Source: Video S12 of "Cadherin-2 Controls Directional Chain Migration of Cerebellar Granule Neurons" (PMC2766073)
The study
The authors film cerebellar granule cells in living, anaesthetised zebrafish embryos and test what the adhesion molecule Cadherin-2 does in their migration, comparing wild type with Cadherin-2 mutants rescued for early neurulation defects.

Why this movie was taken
It is the wild-type case in the analysis of centrosome (CS) and leading edge (LE) dynamics. Granule cells carry the gata1:GFP transgene, which fills the cell and shows its outline; the centrosome is labelled with Centrin2-tdTomato (a red fluorescent protein), expressed from injected Gal4/UAS plasmids. Confocal time-lapse. A title card reads 60hpf (hours post fertilization). A later card announces "LE/CS tracings", with LE written in blue and CS in green, so a part with manual tracings presumably follows it; green there would mean the traced centrosome, not GFP. The paper says this type of analysis covered 90 min; frame interval, scale and orientation of this movie are not stated. Title cards take up some of the frames.

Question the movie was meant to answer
How do the positions of the centrosome and the leading edge change over time, relative to each other, in a wild-type granule cell?

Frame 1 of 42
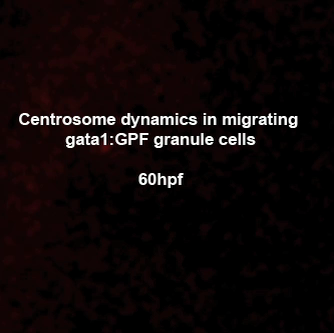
Cerebellar granule cells are young neurons that migrate from their birthplace in the rhombic lip, the dorsal edge of the hindbrain, to the sites where they settle and differentiate. A migrating cell has to coordinate its parts: the leading edge extends and makes adhesive contacts, the centrosome organises microtubules that reach toward the front and around the nucleus, and the soma must follow. In cultured mouse granule neurons, the centrosome often advances into the leading process before the nucleus is moved up behind it by motor and actomyosin forces [PMC4289176]. Whether it keeps this forward position in a living zebrafish brain, or shifts as the leading edge extends and retracts, is what this movie can test. Cadherin-2 matters because it joins neighbouring cells and could couple those contacts to the cytoskeleton inside, so this wild-type cell sets the reference for the mutant.

At 60 hpf the granule cells should be in their migratory period, but this opening frame shows no cell outline yet. Behind the title, one small Centrin2-tdTomato spot stands out from faint, diffuse signal and could be a centrosome. Without GFP it cannot be assigned to a cell, so the cell's polarity, direction and initial centrosome-to-leading-edge distance remain unknown.

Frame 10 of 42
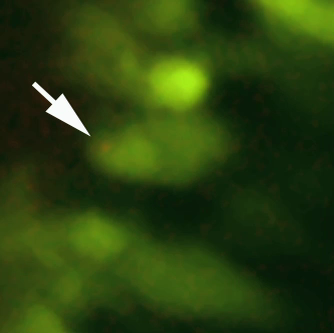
The arrowed granule cell carries its centrosome near one end, a polarised layout that would suit a cell with its microtubule-organising centre ahead of the nucleus. The Centrin2-tdTomato spot lies just inside the tapered margin of the GFP-filled body, with the brighter, rounded part, probably the soma, behind it. Whether this end is the leading edge is not yet shown, since no displacement has been seen. The dimmer GFP extending from the opposite side could be the rest of this cell or an overlapping neighbour.

Nearby granule cells also fill with GFP, some rounded and others elongated, but none shows an equally clear centrosome, as expected if few cells took up the injected plasmids. The marked centrosome can therefore be followed in a crowded tissue.

The spot behind the title was at this same position, so it was this centrosome. That match is not evidence that the centrosome stayed still, because the title card may simply overlay the same time point.

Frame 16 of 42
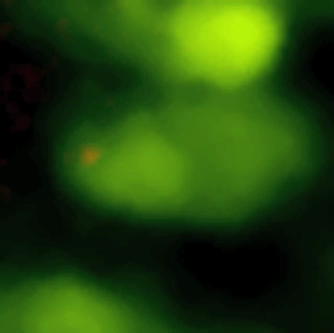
The granule cell has not visibly moved or repolarised, because the arrowed view was a single held image and this is the same layout enlarged almost twofold. The centrosome keeps nearly the same place between the tapered margin, the brighter GFP body and the bright neighbour. This gives a starting layout but no evidence yet of migration.

The closer view shows a thin zone of dim GFP between the Centrin2-tdTomato spot and the tapered end, so the centrosome sits a little behind that margin rather than pressed against it. A second, dimmer GFP zone spreads from the flank beside the centrosome toward the bright neighbour. This could be a thin process of the same cell, so the leading edge may lie there instead of at the tapered end; its boundary is too faint to settle the matter.

The dim region on the opposite side is as broad as the brighter body and meets it at a rounded border, which makes an overlapping neighbour more likely than a trailing process, though this remains unproven.

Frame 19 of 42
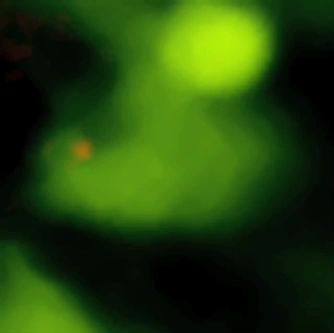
The granule cell is changing its internal layout: its centrosome has moved from level with the soma's middle to the flank facing the bright neighbour. In the two unannotated time points of this interval, the Centrin2-tdTomato spot first advanced along that flank, by roughly a fifth of the cell's depth relative to the body. It then moved back, but the cell and its neighbours moved back by a similar amount, so most of that return is shared movement, not centrosome retreat.

The GFP-filled body meanwhile spread past the centrosome at the tapered end, widening the zone between spot and margin by roughly half. Neighbouring cells moved in broadly the same direction, so drift or collective movement accounts for much of the body's net travel. The changed spacing is better evidence of an internal rearrangement. If the front lies on the neighbour-facing side, the centrosome is reorienting toward it; cell rotation or a focus change could look similar.

The rounded border with the dimmer region has faded, weakening my earlier case for an overlapping neighbour; that GFP could belong to this cell.

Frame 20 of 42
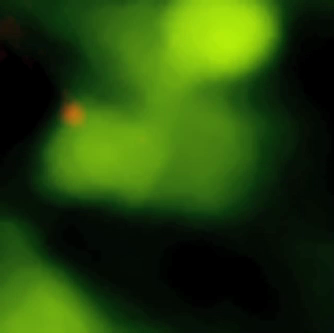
The granule cell's centrosome has advanced along the neighbour-facing flank to the corner of the GFP-filled body, almost at the cell's edge. The cell and its neighbours shifted the same way, but the Centrin2-tdTomato spot went about twice as far as the neighbours, so drift explains only part of its travel. The dim zone between the spot and the tapered margin has nearly gone, mainly because the centrosome now lies at a different part of the outline. The tapered margin beside the soma has hardly moved, so this is not clear evidence of edge retraction. Dynein pulling on microtubules anchored at the cortex could move the centrosome this way, as could actin flow driven by myosin II, though rotation or a focus change could also bring it to the edge.

The brighter GFP body has become compact, perhaps as the soma rounded and moved up. Its rounded border with the dimmer region is back, again favouring an overlapping neighbour, so the border's earlier fading was weak evidence against one.

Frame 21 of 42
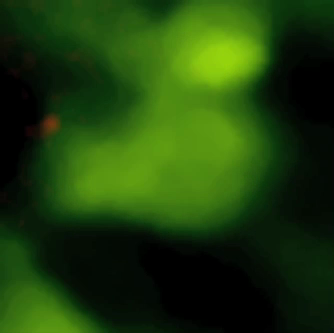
The centrosome has pulled away from the bulk of its cell into thin, dim cytoplasm. The Centrin2-tdTomato spot now lies at the lateral limit of a dim GFP zone, and its distance from the brighter body, probably the soma, has grown by more than half. Shared movement does not explain this: the cell and both neighbours shifted together in the direction away from the bright neighbour's side, while the centrosome also moved sideways, out past the soma, and the body did not follow. Dim GFP continues from the spot along the side facing the bright neighbour, so the centrosome is at one border of this thin zone but not necessarily at its tip. If the zone is the base of a leading process, the centrosome has entered it ahead of the soma, as it does in cultured granule neurons before the nucleus moves. Dynein or myosin-driven flow could provide the force.

Both the centrosome and the body have dimmed, as has the bright neighbour, so a focus change may exaggerate the separation. The body's border with the opposite region has blurred again as that region brightened, so it cannot settle which GFP belongs to this cell.

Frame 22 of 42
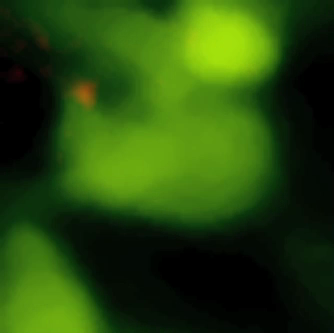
The granule cell's centrosome has moved toward the side of the bright neighbour, and the direction from soma to centrosome has turned by roughly 20 degrees. This is the centrosome's largest single move so far: the Centrin2-tdTomato spot travelled at least three times as far as either neighbour, and the soma moved less than they did, so shared drift explains little of it. A narrow GFP-filled shoulder now lies beneath the spot, and dim GFP continues beyond it. The centrosome's distance from the brighter body has shortened only slightly. It therefore remains well out from the soma, probably in or at the base of a thin process, and is reorienting toward the neighbour-facing side. Rotation of the whole cell would look similar, though the body's outline gives little sign of it.

GFP has brightened in this cell and its neighbours, suggesting that focus has recovered. Because the centrosome is still well separated from the body, the earlier widening was probably not only a focus effect. The soma has not clearly closed that gap, so a nuclear catch-up step is not evident. The tapered neighbour below has moved closer, but contact is not resolved.

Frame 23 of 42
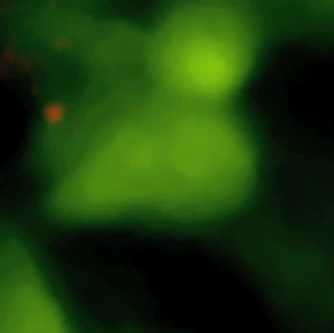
The granule cell again has its centrosome out in thin cytoplasm, with the bulk of the body set back. The two neighbours shifted the same way by about two-thirds as much as the Centrin2-tdTomato spot, so much of this interval is shared drift or collective movement. The centrosome still went farther than the soma and reversed part of its previous turn. It also moved about twice as far as the nearby lateral margin, so the gap between them narrowed. The centrosome remains well away from the soma, which shows no nuclear catch-up. This back-and-forth suits a centrosome pulled from more than one side of the cortex, probably through microtubules, though these are unlabelled.

The GFP-filled shoulder beneath the centrosome has thinned to a dim zone, and the brighter body now has a slanted border and a pointed corner away from the centrosome. That second taper leaves the front uncertain. The whole field has dimmed, so a focal shift could exaggerate the thinning and part of the centrosome's return.

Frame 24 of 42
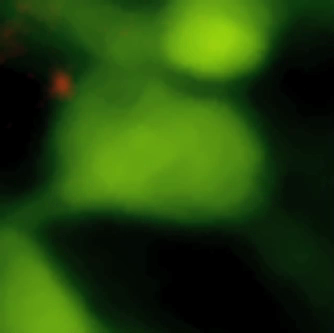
The granule cell's centrosome has advanced again toward the side of the bright neighbour, while the soma stayed almost in place. The Centrin2-tdTomato spot moved about as far as the bright neighbour, but this cell's body and the tapered neighbour below moved much less, so shared drift is not enough to explain its step. The spot now lies at the outer border of the GFP-filled region, well beyond the brighter body, and no nuclear catch-up is evident: the nucleus is unlabelled, and the distance from the centrosome to the body's middle has not shortened clearly.

The thin zone beside the centrosome is brighter and the slanted body has become broader and blunter, which would suit cytoplasm or soma flowing toward the centrosome's side. GFP has also brightened in the neighbours, so recovered focus is an equally good explanation. The lateral margin beside the centrosome has drawn in, narrowing the gap between them.

A dark cleft now separates this cell from the bright neighbour, which has shifted away from it; this suggests reduced contact, or a sharper optical section. The pointed corner noted earlier has blunted, so it is now weaker evidence for a second front.

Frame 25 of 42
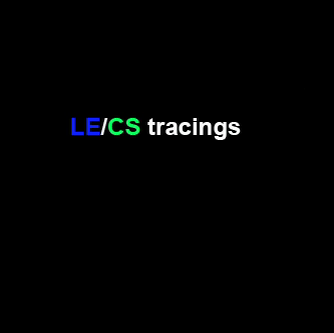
The granule cell is out of view behind a title card announcing leading-edge and centrosome tracings, so this interval shows no new behaviour, and the cell's disappearance is not a biological event.

In the raw sequence, the centrosome travelled, with brief reversals, from level with the soma's middle to well out on the side facing the bright neighbour. The soma made little matching progress in that direction. That would suit a centrosome drawn into a thin process ahead of the nucleus, probably by microtubules held at the cortex or by actomyosin flow, rather than one fixed at a constant distance from the soma. The leading edge itself was never clear, because the GFP on that side is faint, so I could not say how far ahead of the centrosome it lay.

The tracings should show which margin the authors took as the front and whether the centrosome ever overtakes it. If they replay the same frames, they will clarify these movements but not confirm them independently, and shared tissue drift will still need separating from movement within the cell.

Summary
A migrating granule cell must coordinate its leading edge, centrosome and soma. In other work, dynein pulling on microtubules and myosin II-driven actin flow bring the centrosome into the leading process, and the nucleus follows [PMC4289176]. Here, at about 60 hpf, the Centrin2-tdTomato centrosome began level with the middle of the GFP-filled soma (frames 10-16). It shifted to the flank facing a bright neighbour (17-19), reached the cell's corner (20), entered thin cytoplasm away from the soma (21), and turned toward the neighbour's side (22). After a partial return (23) it advanced again (24). Relative to the cell, it moved out by about two-thirds of the soma's depth; the soma did not clearly follow. Tissue jitter accounts for much of the back-and-forth. The authors' tracings (33-42) replay the same nine time points and place the leading edge in dim GFP on this neighbour-facing side, not at the tapered end. Forces, microtubules and nucleus were unlabelled. Frame interval and scale are unstated, so no rates can be given.

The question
Answered for this cell. In the tracings the leading edge lies ahead of the centrosome at all nine time points, and the centrosome never overtakes it. Their separation is not fixed. It grew by about a fifth at the first step (16 to 17) as the edge moved out, fell to less than half its starting value by frame 21, widened again at 23 as the edge moved out and the centrosome fell back, and closed again at 24. Overall the gap more than halved, because relative to the cell the centrosome advanced about twice as far as the edge. The edge mostly wavered within a small area and moved out clearly only near the end. So the centrosome catches up with a rather steady edge while the soma lags. Limits: the traced edge lies in GFP only about a sixth to a third as bright as the soma, so its position depends on the tracer; the tracings are not drift-corrected; and one cell cannot establish the wild-type pattern. In the paper's mutant movie (Video S13) one centrosome also neared its traced edge, then fell back close to its start at the last time point. One cell of each kind cannot show that Cadherin-2 causes the difference.

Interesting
1. The centrosome left the soma's tapered end and turned toward the traced leading edge on the neighbour-facing flank. Polarity may have been set by the edge first and followed by the centrosome. Confidence is moderate, since whole-cell rotation would look similar. Labelling nucleus and membrane in three dimensions would separate them.

2. The far side of the GFP-filled region drew in more than the bright neighbour moved, mostly at the first step (16 to 17), so the region shortened between frames 16 and 23. This could be contraction of the soma, but it lies across the direction of the traced front and did not push the soma clearly toward it. Confidence is low, because an overlapping neighbour may form the far side. Single-cell labelling, a myosin reporter and blebbistatin would test it.

3. GFP looked continuous between this cell and the bright neighbour (21), then a dark cleft appeared (24) as the neighbour shifted away and the centrosome advanced on that side. Their adhesion may remodel as the cell shifts, perhaps through Cadherin-2; in mouse cortical neurons, blocking cadherins keeps the centrosome close to the nucleus [PMC4920171]. Confidence is low, since focus could produce the cleft. Imaging tagged Cadherin-2 with mosaic membrane labels would show whether contacts really break, and whether centrosome movement follows.

